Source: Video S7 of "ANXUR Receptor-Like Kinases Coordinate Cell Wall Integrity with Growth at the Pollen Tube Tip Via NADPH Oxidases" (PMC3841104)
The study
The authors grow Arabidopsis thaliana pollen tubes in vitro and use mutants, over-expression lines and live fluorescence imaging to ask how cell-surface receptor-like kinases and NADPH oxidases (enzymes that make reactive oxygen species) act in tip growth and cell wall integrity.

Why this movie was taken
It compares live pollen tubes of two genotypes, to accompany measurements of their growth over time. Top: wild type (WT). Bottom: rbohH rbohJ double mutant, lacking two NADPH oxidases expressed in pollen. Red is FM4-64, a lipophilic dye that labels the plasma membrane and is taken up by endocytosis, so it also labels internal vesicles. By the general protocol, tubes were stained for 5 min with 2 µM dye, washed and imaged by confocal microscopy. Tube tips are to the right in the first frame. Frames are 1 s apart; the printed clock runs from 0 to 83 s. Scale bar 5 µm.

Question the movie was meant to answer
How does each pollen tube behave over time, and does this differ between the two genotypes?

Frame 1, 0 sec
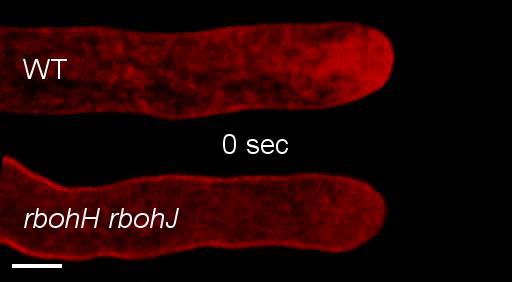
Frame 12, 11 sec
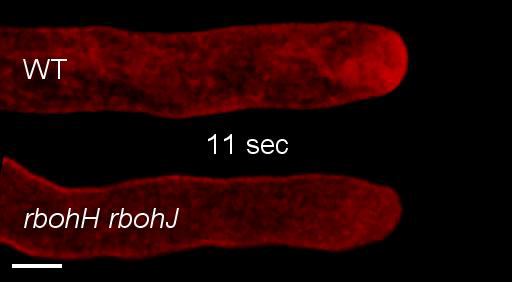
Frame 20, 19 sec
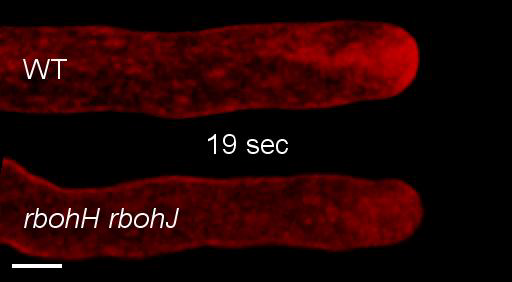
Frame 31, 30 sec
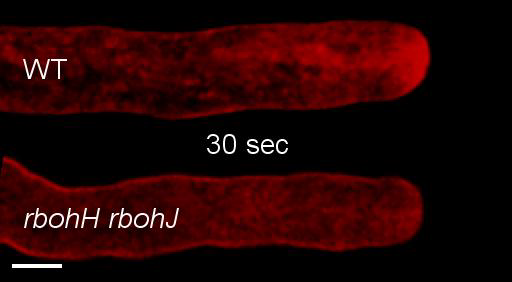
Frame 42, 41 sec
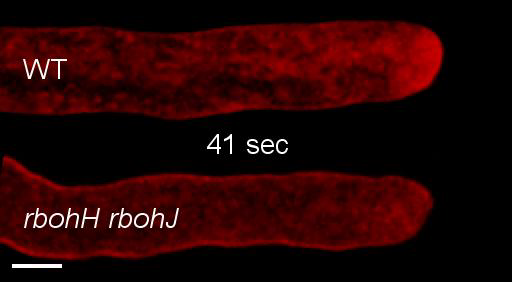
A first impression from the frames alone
The mutant cycle looks three-phased: stop, wild-type-like creep, then a sudden fast phase. Seen: growth does not swing smoothly. After the first stall the tip creeps for about 14 s (35-49 s) at roughly 0.11 µm/s, close to the wild-type pace, then switches within a few seconds to about 0.3-0.4 µm/s. A slower stretch also precedes the fast one at 0-7 s and at 69-75 s, and the first fast phase ends very abruptly at about 19 s. Inference: a roughly normal growth mode may still exist without these oxidases, and the defect may be a failure to stop a threshold-like switch into runaway yielding followed by an overshooting brake (a relaxation oscillator rather than a sinusoidal one).

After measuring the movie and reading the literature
Mutant pollen tube stops, ramps up and surges
One pollen tube lacking two oxidase enzymes stopped, restarted and surged about every 39 seconds, but its steady creep and sudden switch appear in tip position in only one of three accelerations, and its added area rises smoothly in all three.

The claimed third phase, a steady creep that suddenly switches to fast growth, is found in one of three accelerations of one tube when tip position is followed, and in none of three when added area is followed. Simulated steps were recovered in at least 92% of runs, so the test could have seen them.

What is seen is a strong growth cycle. The mutant tip stops, restarts, surges to about 0.35 µm/s and stops again, with two peaks 39 s apart, while the wild-type tube beside it advances steadily at nearly the same mean pace. The cycle is not sinusoidal: its second harmonic is as strong as its first. Frames are not repeated and the shanks hardly move.

The reader was right that the pace between stall and surge is close to wild type: 0.117 against 0.111 µm/s. Correcting for the slimmer mutant tube leaves 0.109 against 0.120. But it is a ramp, not a plateau. The first 8 s add clearly less area than wild type, and the rate then climbs. In that interval the flat apex becomes an off-centre point, which probably makes tip position look more stepped than growth is. Narrowing exceeded the wild-type range in both restarts, but was large only in the first: 1.4 and 0.5 µm, against at most 0.38 µm in wild type. In the other restart it is hardly visible by eye, and wild type shows a smaller dip in area per advance too.

In Video S6, one of three mutant tubes stops and surges, and none of three wild-type tubes does; frames are too far apart to test the waveform. The complemented tube in Video S2 is steady.

The mechanism is untested. Nothing in this movie reports calcium or wall state, so neither a threshold nor an overshooting brake is shown, and a smooth but nonlinear oscillator fits as well. Relaxation-like dynamics are not excluded.

The paper already calls the growth jerky and reports higher variance; its other mutant curves also show steps, and one wild-type curve varies. A review credits Lassig 2014, which I could not read, with growth oscillations and calcium bursts in this mutant. Complex waveforms are known in lily and Petunia. What is left is a description of waveform and tip shape in one tube. Contour tracking of many mutant and slowly growing wild-type tubes would decide whether the narrow restart is real and specific.

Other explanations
1. Threshold switch between two moving modes / relaxation oscillator (reader; about 20%). For: cycle-2 tip trace, strong second harmonic, near-WT average pace. Against: cycles 1 and 3, area in 3 of 3, no log-scale bimodality. Untested: the trigger.
2. Spatial bi-oscillator as in lily (about 8% as a full account). For: advance per cycle 4.32 and 4.35 µm. Against: fit error 0.19-0.23 µm against noise 0.035; 3.4 vs 0.9 µm covered above and below mean speed, not equal.
3. Irregular jerky growth with two peaks by chance (about 5% for this tube). For: S6 mutants differ, S10B irregular. Against: two peaks of similar height 39 s apart.
4. Imaging artefact (about 2%). Against: no repeats, still shank, steady WT in the same composite. A focus change of the mutant tip alone cannot be fully excluded.

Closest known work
Nearest opened: PMC3841104 (source): same movie, 'jerky' growth, higher variance. Left as new: only the waveform and tip-shape description of one tube.
PMC7419745 (opened, passages): reports from Lassig et al. 2014 that rbohH rbohJ tubes show 'high frequency growth oscillations correlated with growth-dependent Ca2+ bursts'. Lassig 2014 (Plant J 78:94) itself was not available, so whether it already shows a creep phase is unknown.
PMC6092427 (opened): lily and Petunia tubes with asymmetric, double-period and bursting waveforms, mean period 39 s, wavelength 6.3 µm; other species, no mutant.
PMC5853864 (passages): WT Arabidopsis tubes have steady, arrested and oscillating regimes.
PMC5853307 (passages): pulsatile growth with slow or arrested periods is known.
PMC4001369 (Kaya 2014): not available. PMC3489839, PMC3833986: abstracts only, geometry and wall models of oscillation.

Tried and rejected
My own first reading, that the creep adds much less area than wild type, was mostly wrong: correcting for the slimmer tube brings 35-49 s to 0.109 vs 0.120 µm/s; only the first 8 s stay low.
Two discrete speeds: 1 of 3 in tip position, 0 of 3 in area.
Bimodality: not on a log scale, weak on a raw scale.
Spatial bi-oscillator: poor fit.
FM4-64 as predictor: zero-lag correlation with speed 0.03; larger values lie at the edge of the lag range.
Narrowing as a rule: WT area per µm advanced also dips at 66-73 s (5.5 against 7.4 overall), so part of this measure is ordinary fluctuation.
S6 waveform and shape: too coarse. S2 limited to the first 47 s, before the frame edge; not rboh. A timed-out run was redone.

